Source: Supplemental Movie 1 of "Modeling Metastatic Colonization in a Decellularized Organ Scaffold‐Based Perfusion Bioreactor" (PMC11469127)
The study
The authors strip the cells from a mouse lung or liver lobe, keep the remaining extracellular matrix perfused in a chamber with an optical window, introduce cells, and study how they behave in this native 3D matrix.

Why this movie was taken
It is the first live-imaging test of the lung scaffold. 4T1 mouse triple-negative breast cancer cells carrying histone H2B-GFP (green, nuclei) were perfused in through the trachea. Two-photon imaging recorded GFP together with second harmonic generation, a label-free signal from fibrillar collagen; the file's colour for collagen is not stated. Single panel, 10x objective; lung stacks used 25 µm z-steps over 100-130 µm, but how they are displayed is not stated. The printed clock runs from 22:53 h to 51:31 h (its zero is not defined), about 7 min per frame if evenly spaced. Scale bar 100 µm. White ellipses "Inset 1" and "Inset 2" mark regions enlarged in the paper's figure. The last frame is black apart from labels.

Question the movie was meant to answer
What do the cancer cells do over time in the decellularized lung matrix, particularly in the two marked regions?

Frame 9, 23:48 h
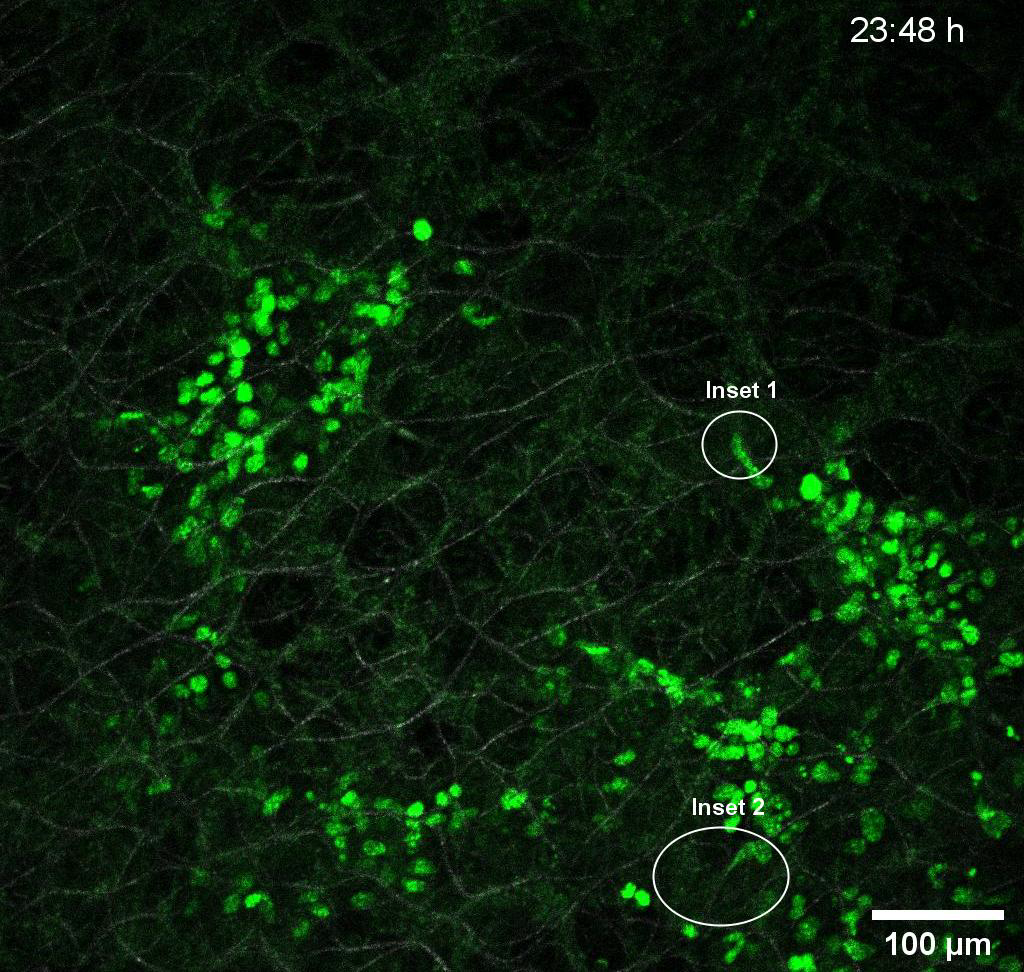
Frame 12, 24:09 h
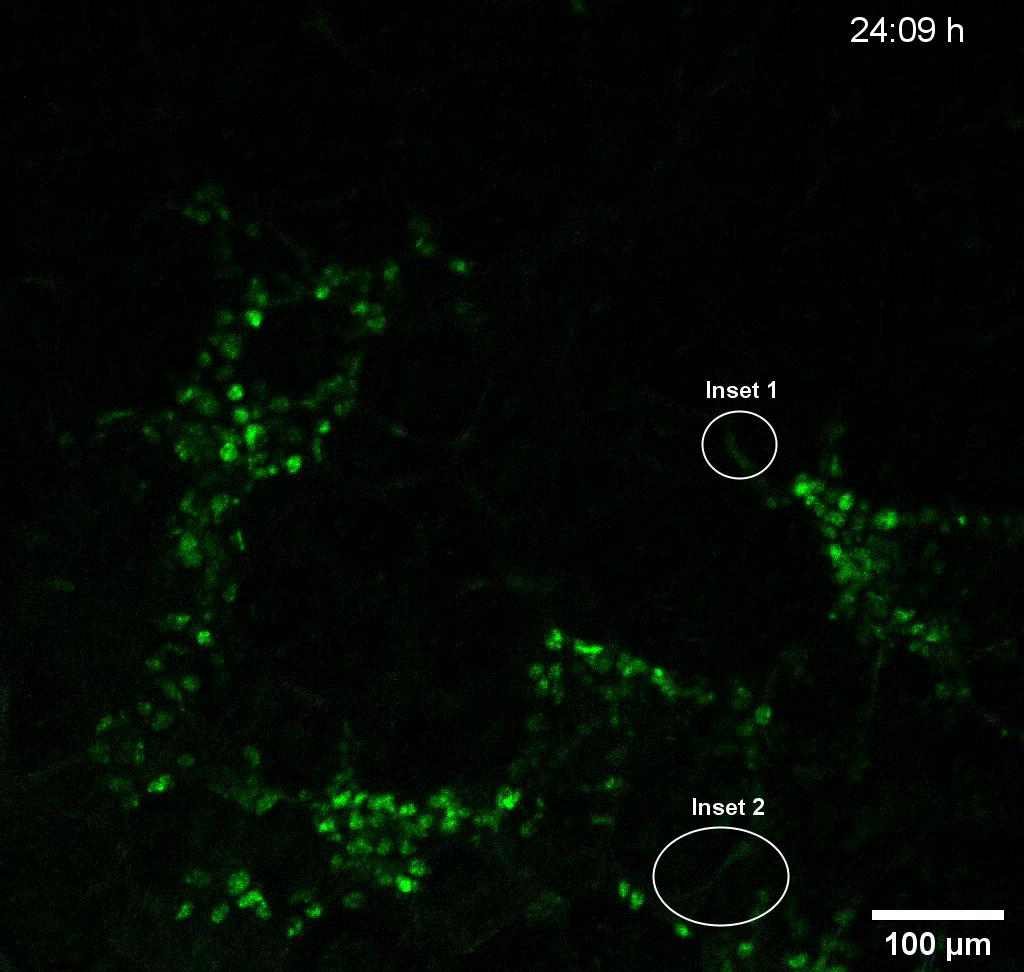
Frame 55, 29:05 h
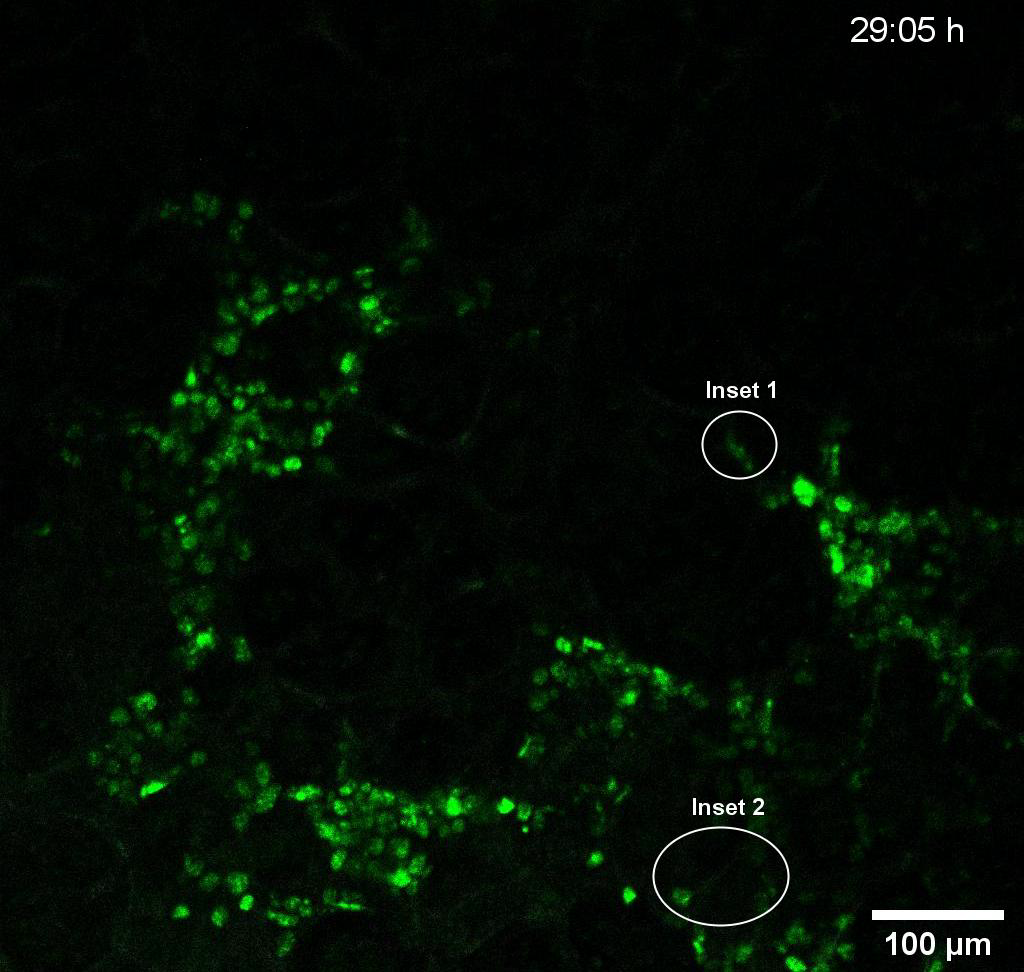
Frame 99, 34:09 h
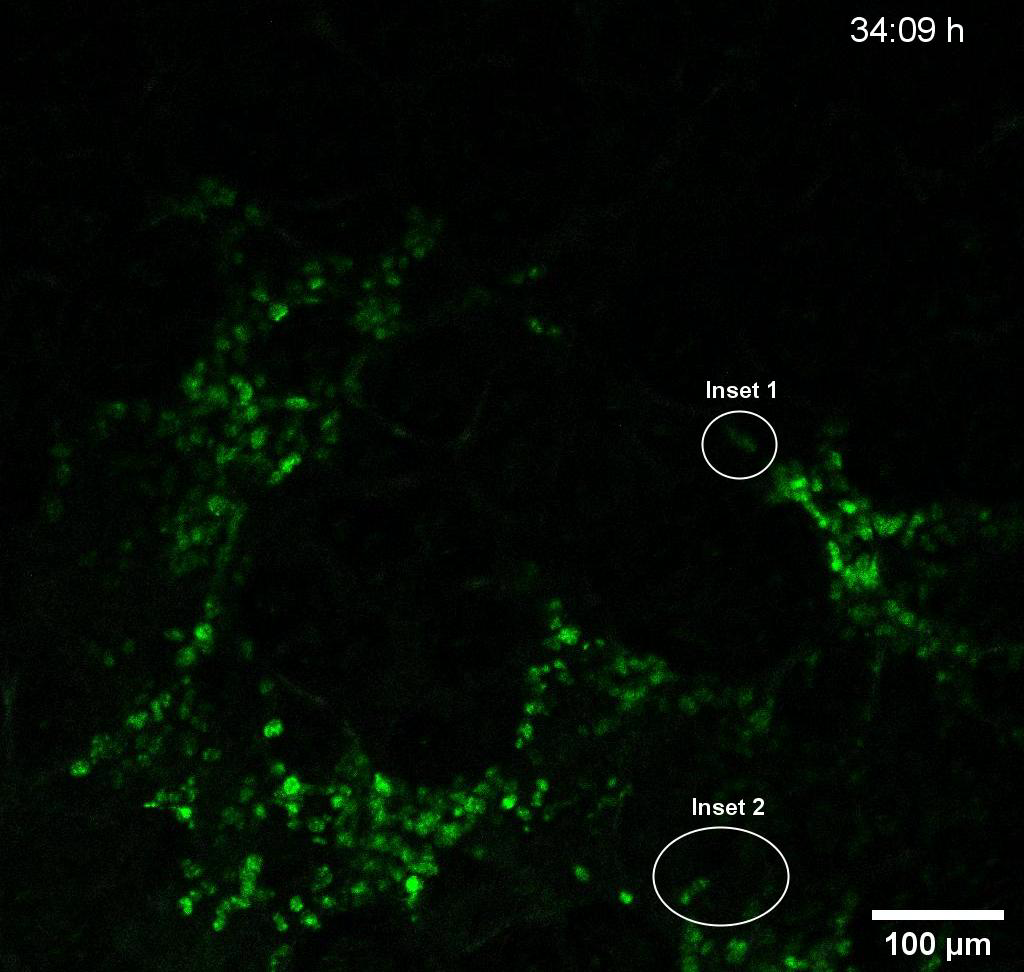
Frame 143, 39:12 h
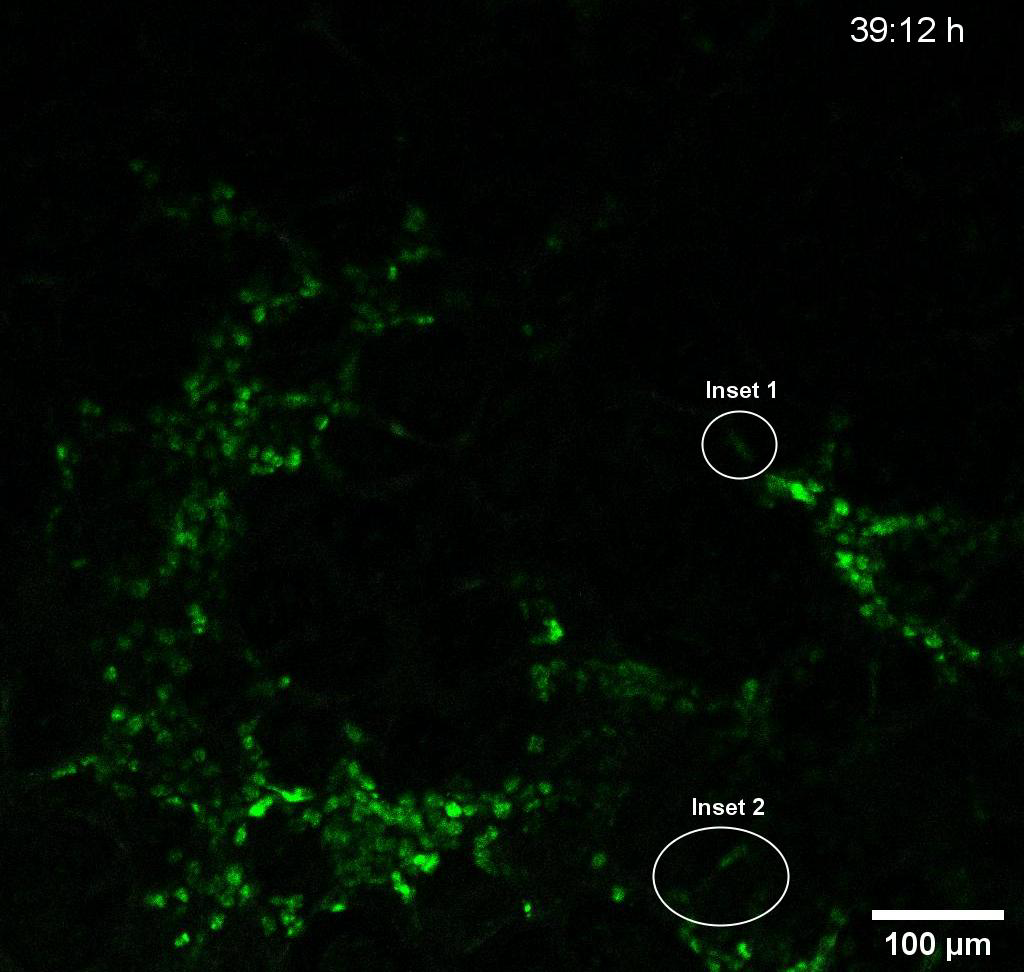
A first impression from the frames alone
One path is used out, back, and probably out again after a division. Seen (notes): a stretched nucleus slid about 50 µm outward at roughly 20 µm/h, rested about five hours, and returned on the same line at roughly 9 µm/h. It was then replaced by a dense bar and two separating bars (38:24-38:31 h). From about 43 h one nucleus went out along the same line while another stayed at the starting edge. Inference: a persistent physical track (fibre, septal edge or narrow channel) constrains where the cell goes but not which way. The slower return could be a pre-mitotic slowdown. If the daughters are correctly identified, one repeated its mother's route and its sister did not. Confidence is high for the first round trip and moderate for the repeat.

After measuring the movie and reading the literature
Cancer cell shuttles along one lung-matrix path
In an emptied mouse lung, one breast cancer cell crept about 50 µm out along a line, waited about four hours, came back on the same line and divided; one probable daughter then started out along it again, while the paper's figure stops before the return.

One cancer cell of one tracked made a round trip. At the edge of a cluster in an emptied mouse lung, its nucleus stretched into a thin rod, slid to the far side of a gap, rested as a compact body, stretched again, came back and divided. The movie has a 76-minute depth and brightness cycle that could imitate movement, but the nucleus moves continuously within bright phases and its excursion spans many cycles. It went about 48 µm at 21 µm/h, rested about four hours and returned at 7 µm/h, staying within about 2 µm of its outward line. Chromatin condensed at frame 136 and two bars parted at 137.

From about frame 153 the outer nucleus moved another 24 µm along the same band at 4 µm/h. Its arrival is not shown, because a nucleus was already at the far end. It is probably a daughter. The nucleus that stayed is less certainly her sister, since neighbours are close and one had divided earlier. Lineage cannot be tested here. The other marked division, Inset 1, does not repeat the pattern: both daughters appear to leave toward the cluster. Other cells were not counted.

The favoured explanation is a local linear guide that permits travel both ways. It is supported on the inner half, where collagen lies under the path with no nucleus present. It is not established on the outer half. There, bright frames show no collagen ridge and the visible fibre is about 12 µm away. Other depths give a weak ridge, present even before the first run, but 4-7% of random lines match it and green leakage could supply much of it. The guide might instead be a septal edge or channel; a self-made trail, or no guide at all, also remains possible. The cause of reversal is unknown; a second nucleus appears beside the cell around then. A pre-mitotic slowdown is not favoured, because the second run was slower still.

The paper's Figure 1f shows only the outward run as migration along a collagen fibre. Its last panel matches frame 73, just before the return. Figures 2-4 and the supplement legends do not show this event. Movie 2 cannot test it.

Switching direction on fibres and elongated division in collagen are known. What remains new is one well-recorded case in native lung matrix, with probable but unproven partial reuse by a daughter.

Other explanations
1. Focus oscillation or drift imitating motion. For: 76 min cycle and lateral wobble. Against: continuous movement within bright phases (frames 37-44), 48 µm, many cycles. About 3%.

2. Different cells made the out and return runs. For: neighbours; a second nucleus at the far end by about frames 108-120. Against: the resting nucleus is followed frames 48-82 and visibly stretches into the returning one (frames 81-103). About 8%.

3. Contact at the far end triggered the reversal. For: a second lobe or nucleus beside the resting cell, frames 85-120. Against: no membrane label; arrival time unclear. About 25%; compatible with guidance.

4. Pre-mitotic slowing explains the slow return. For: it ends in mitosis. Against: the second run was slower (4.0 µm/h) with no division seen during it. Cannot tell from one case.

5. Trail made by the first passage. For: path reused. Against: inner fibre visible beforehand, and a weak outer-half signal already present in frames 1-22, though that signal is uncertain. About 20%.

6. Second outward nucleus is an unrelated neighbour. For: nuclei within about 20 µm, dark phases. Against: outer bar is followed from frame 137. About 25%.

7. No guide: the cell simply extends and retracts along its own long axis, staying tethered to the cluster. For: reversal without turning, one case, no proven outer fibre. Against: it fully leaves the start edge and compacts at the far end (frames 48-80). About 15%.

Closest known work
PMC11469127 (source; opened): same cell and outward run; lacks return, this cell's division and second run.

PMC8234170 (opened, keyword passages): nearest for behaviour. Breast carcinoma cells on single fibres; H2B-GFP tracks score each step as continuing or switching by 180 degrees, so reversal on a fibre is expected. Differs: engineered fibres, nondividing cells only.

PMC4872764 (opened, keyword passages): nearest for division. Elongated cells divide along their long axis in 3D collagen and narrow channels; microtracks are left. Differs: no out-and-back route or daughter retracing in the passages read.

Abstract only: PMC11062138 (1D lane migration), PMC5161303 (reversal after collision on lines), PMC10903482 (collective back-and-forth in mammary organoids).

LEFT AS NEW: one round trip ending in division in native lung matrix, with a probable partial reuse by a daughter.

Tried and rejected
Unrolled z-slices as the cause of the motion: rejected. A fibre beneath the whole route: not established; my earlier stronger wording about an outer strand is withdrawn because random lines and green leakage come close. Inset 1 as a second example: does not repeat the pattern (coarse sampling, not tracked). Thresholding failed in dark phases by picking up the ellipse; filtered before fitting. First correlation run ran out of memory, repeated. Literature searches for daughter retracing, pre-mitotic reversal and cell trails gave no match. Not done: frequency of return trips among other nuclei.

